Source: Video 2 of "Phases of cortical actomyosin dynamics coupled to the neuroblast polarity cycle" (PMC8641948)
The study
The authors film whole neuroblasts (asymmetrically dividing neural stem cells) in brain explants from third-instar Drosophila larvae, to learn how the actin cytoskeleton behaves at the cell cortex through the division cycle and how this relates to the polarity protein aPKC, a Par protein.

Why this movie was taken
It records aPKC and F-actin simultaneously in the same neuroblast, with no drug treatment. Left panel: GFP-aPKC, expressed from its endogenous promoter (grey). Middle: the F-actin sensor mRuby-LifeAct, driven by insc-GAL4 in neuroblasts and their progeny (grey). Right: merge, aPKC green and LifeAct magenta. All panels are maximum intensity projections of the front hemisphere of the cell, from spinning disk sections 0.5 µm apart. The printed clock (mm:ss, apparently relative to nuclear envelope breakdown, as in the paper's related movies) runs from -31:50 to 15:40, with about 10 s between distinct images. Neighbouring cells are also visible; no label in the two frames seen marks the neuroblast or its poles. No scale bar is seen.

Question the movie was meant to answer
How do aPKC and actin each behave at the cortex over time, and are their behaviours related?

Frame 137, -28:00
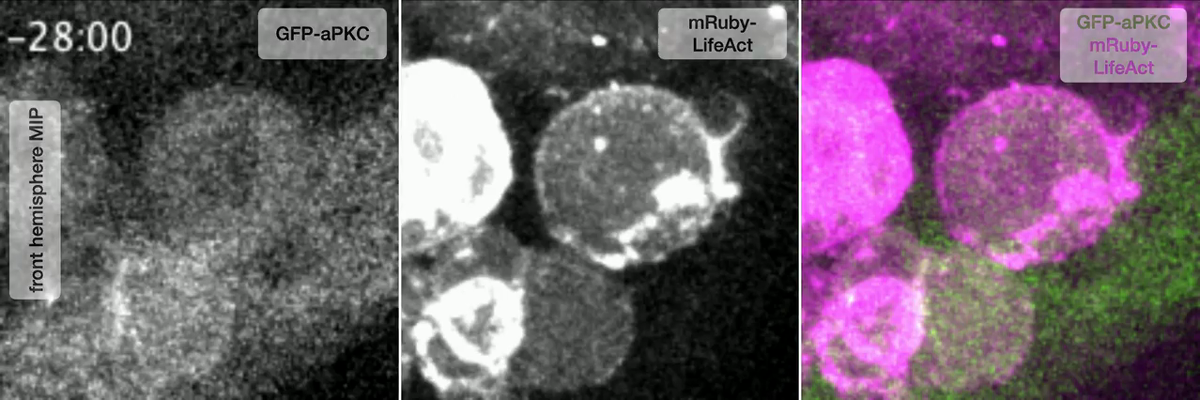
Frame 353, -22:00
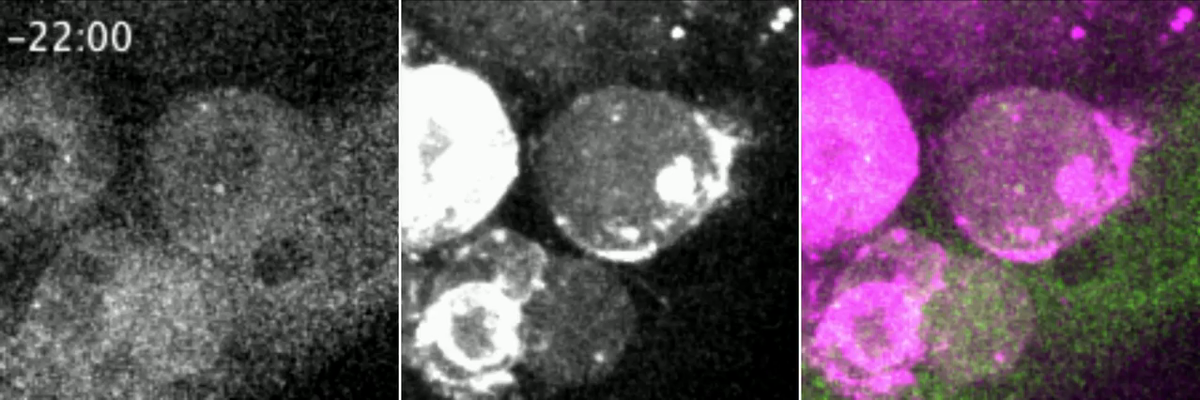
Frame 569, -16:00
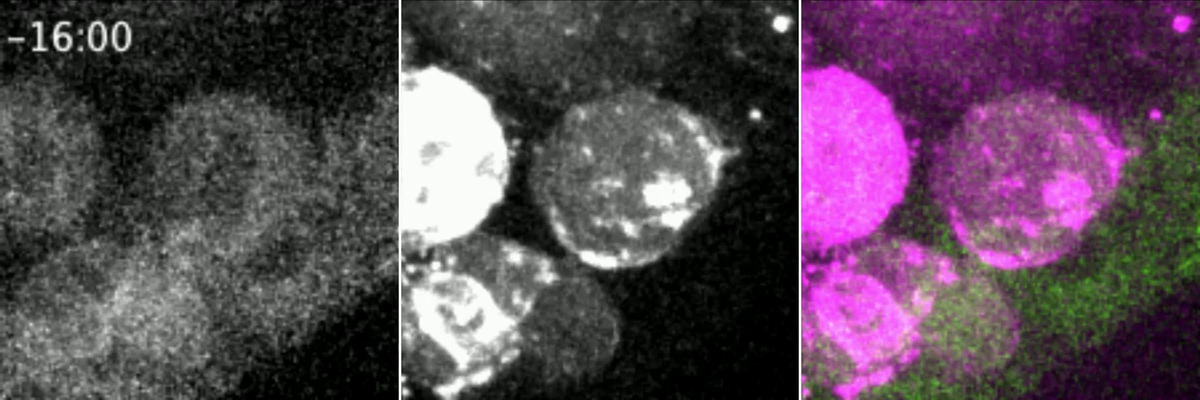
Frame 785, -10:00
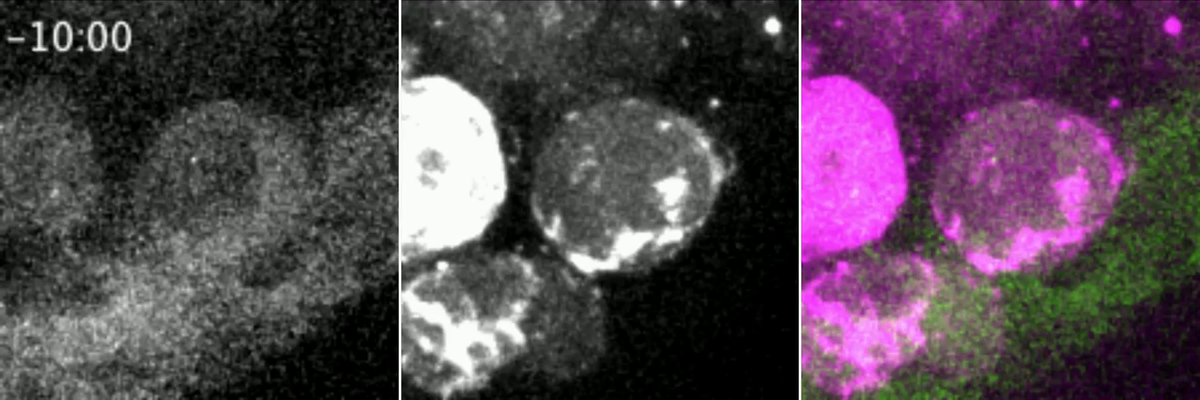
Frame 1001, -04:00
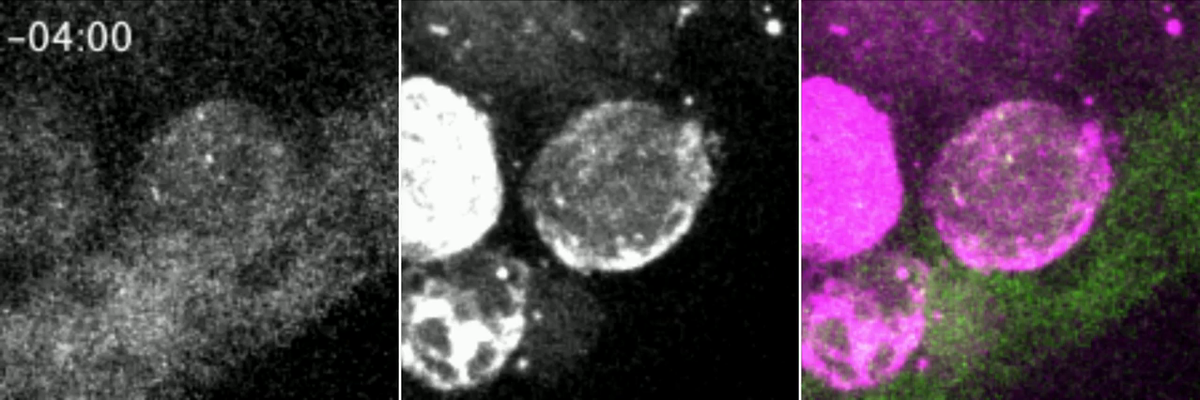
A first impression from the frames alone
One aPKC focus may persist through late interphase, long before the cap. A small bright aPKC focus lies at nearly the same place in the sampled images at -12:50, -10:10, -08:50, -07:20, -06:00, -04:40 and -04:00, with a fainter candidate at -22:20. The notes treated the -14:30 to -12:30 focus and the foci after -06:30 as separate. The images at -10:10 and -08:50 bridge that gap and suggest one structure present for about ten minutes while actin pulses pass over it. It may be a centrosome-associated pool, a vesicle, or a stable membrane cluster that seeds recruitment. The last option would put a polarity landmark before the prophase cap. The projection hides its depth, so its identity is inference.

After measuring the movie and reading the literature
Polarity-protein speck seen before prophase in one cell
In one fly neural stem cell a faint speck of the polarity protein aPKC can be followed, with short gaps, from about 26 to 8 minutes before nuclear envelope breakdown, when the protein is described as cytoplasmic; new specks then appear nearer the future pole, and the old one was not shown to seed the polar cap.

The tests that would identify this speck, z-depth and centrosome, membrane and untagged controls, cannot be run on projections. The one control available, GFP-Sqh, also gave persistent bright paths (3 of 3 projection blocks), so aPKC specificity is not established.

During interphase the neuroblast's aPKC is described as cytoplasmic, and the cap is said to begin as small foci about ten minutes before nuclear envelope breakdown. The reader asked whether one focus is present through late interphase and might seed the cap.

The first half holds in the one followed cell. A small focus appears at about -26 min and stays in one region, beside the dim zone, until about -8 min. Its path scores above time-shuffled frames, another region and the next-best path in the cell, and no excess is seen before -26 min. The faint -22:20 candidate falls on the same track. It moves about 3.6 px per 10 s within a confined area. Short gaps, and a second spot at -10.0 and -9.0 min, leave single identity likely rather than proven. A LifeAct spot lies nearby in 41% of time points but is missing in some bright frames.

The second half does not hold as written. The old focus is last clear at -8.0 min. Twenty seconds later the brightest spot is about 35 px away, nearer the apical pole, and two spots then coexist. The bright focus of -6.5 to -3.4 min, where cap patches later gather, is this apical one. A weaker lower spot may be the old focus. A link from interphase focus to cap is unsupported, not excluded.

Cause and identity are untested. A vesicle, a centrosome pool or a cluster on a persistent membrane domain all remain. The prophase focus follows actin pulses, but other foci and cell edges move too; the interphase track matches in 2 of 9 windows in x and 0 of 9 in y. This does not decide depth.

Repetition is weak: 2 of 11 other neuroblasts, both with paths toward the box edge, at one image per minute. The left neighbour shows persistent foci in 5 of 5 blocks, at unknown cell-cycle stage.

Fig. 2 starts at -3:30. The nearest paper, PMC6524966, puts first foci in early prophase, 11.1 +/- 6.2 min of recruitment before breakdown. What is left as new is an earlier focus in one cell: a modest extension, not a shown polarity landmark.

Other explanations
1. Stable cortical/membrane-domain cluster that seeds the cap (seeding about 0.1; simply cortical about 0.35). For: membrane domains persist in interphase and carry aPKC patches in prophase; partial LifeAct coincidence; a lower spot may survive to -3.7 min. Against: the bright prophase focus appears about 35 px away. The pulse test does not decide: the prophase focus follows the LifeAct centroid (x r=0.79, y r=0.70, lag 0-30 s, circular-shift p<0.005 and 0.04, best of four lags), but other foci (x r=0.53-0.76) and cell edges (0.25-0.53) move too; the interphase track matches in x in 2 of 9 overlapping windows at p<0.05 and in y in 0 of 9.
2. Centrosome-associated pool (about 0.2). For: single, confined, beside the dim zone. Against: no marker; an apically anchored centrosome would be expected nearer the pole (established knowledge).
3. Unrelated short-lived spots (about 0.1 for -26 to -8 min). Against: nulls in checks. For: gaps, and a second spot at -10.0 and -9.0.
4. Autofluorescent granule or channel leak (about 0.15). For: GFP-Sqh movie also yields persistent paths. At the aPKC cap the red channel also rises (153 vs 90), so some leak cannot be ruled out. Against: intermittent red.

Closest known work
Nearest: PMC6524966 (opened, passages). Same: aPKC-GFP cortical foci that diffuse locally, grow and join the cap; some basal-hemisphere foci dissipate before NEB. Differs: first foci in early prophase, recruitment lasting 11.1 +/- 6.2 min (n=20); left as new is one focus from about -26 min in one cell, roughly 2.4 SD earlier than that mean. Also opened: PMC8174105 (passages): membrane domains persist in interphase and mediate aPKC patches in prophase, aPKC itself called cytoplasmic in interphase. PMC7211019 (passages): Par puncta emerge from prophase. PMC5783611 and PMC11216751, passages: no interphase neuroblast aPKC/Baz focus seen in the passages read. PMC6138640: abstract opening only.

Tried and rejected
A first kymograph was blank (image filtered with the wrong scaling) and was redone. Whole-cell segmentation failed because neighbours merged; edges were measured instead. A contrast "prophase foci ride actin pulses, the interphase focus does not" looked good in a check but weakened in a check. GFP-Sqh as a negative control came out positive, with basal progeny signal inside the box. The shuffle test also flags post-division main-cell signal at the box edge (3.26 vs 2.77), so an excess alone does not identify an aPKC focus. fig2-video1 is too sparse, as decoded, for real tracking.

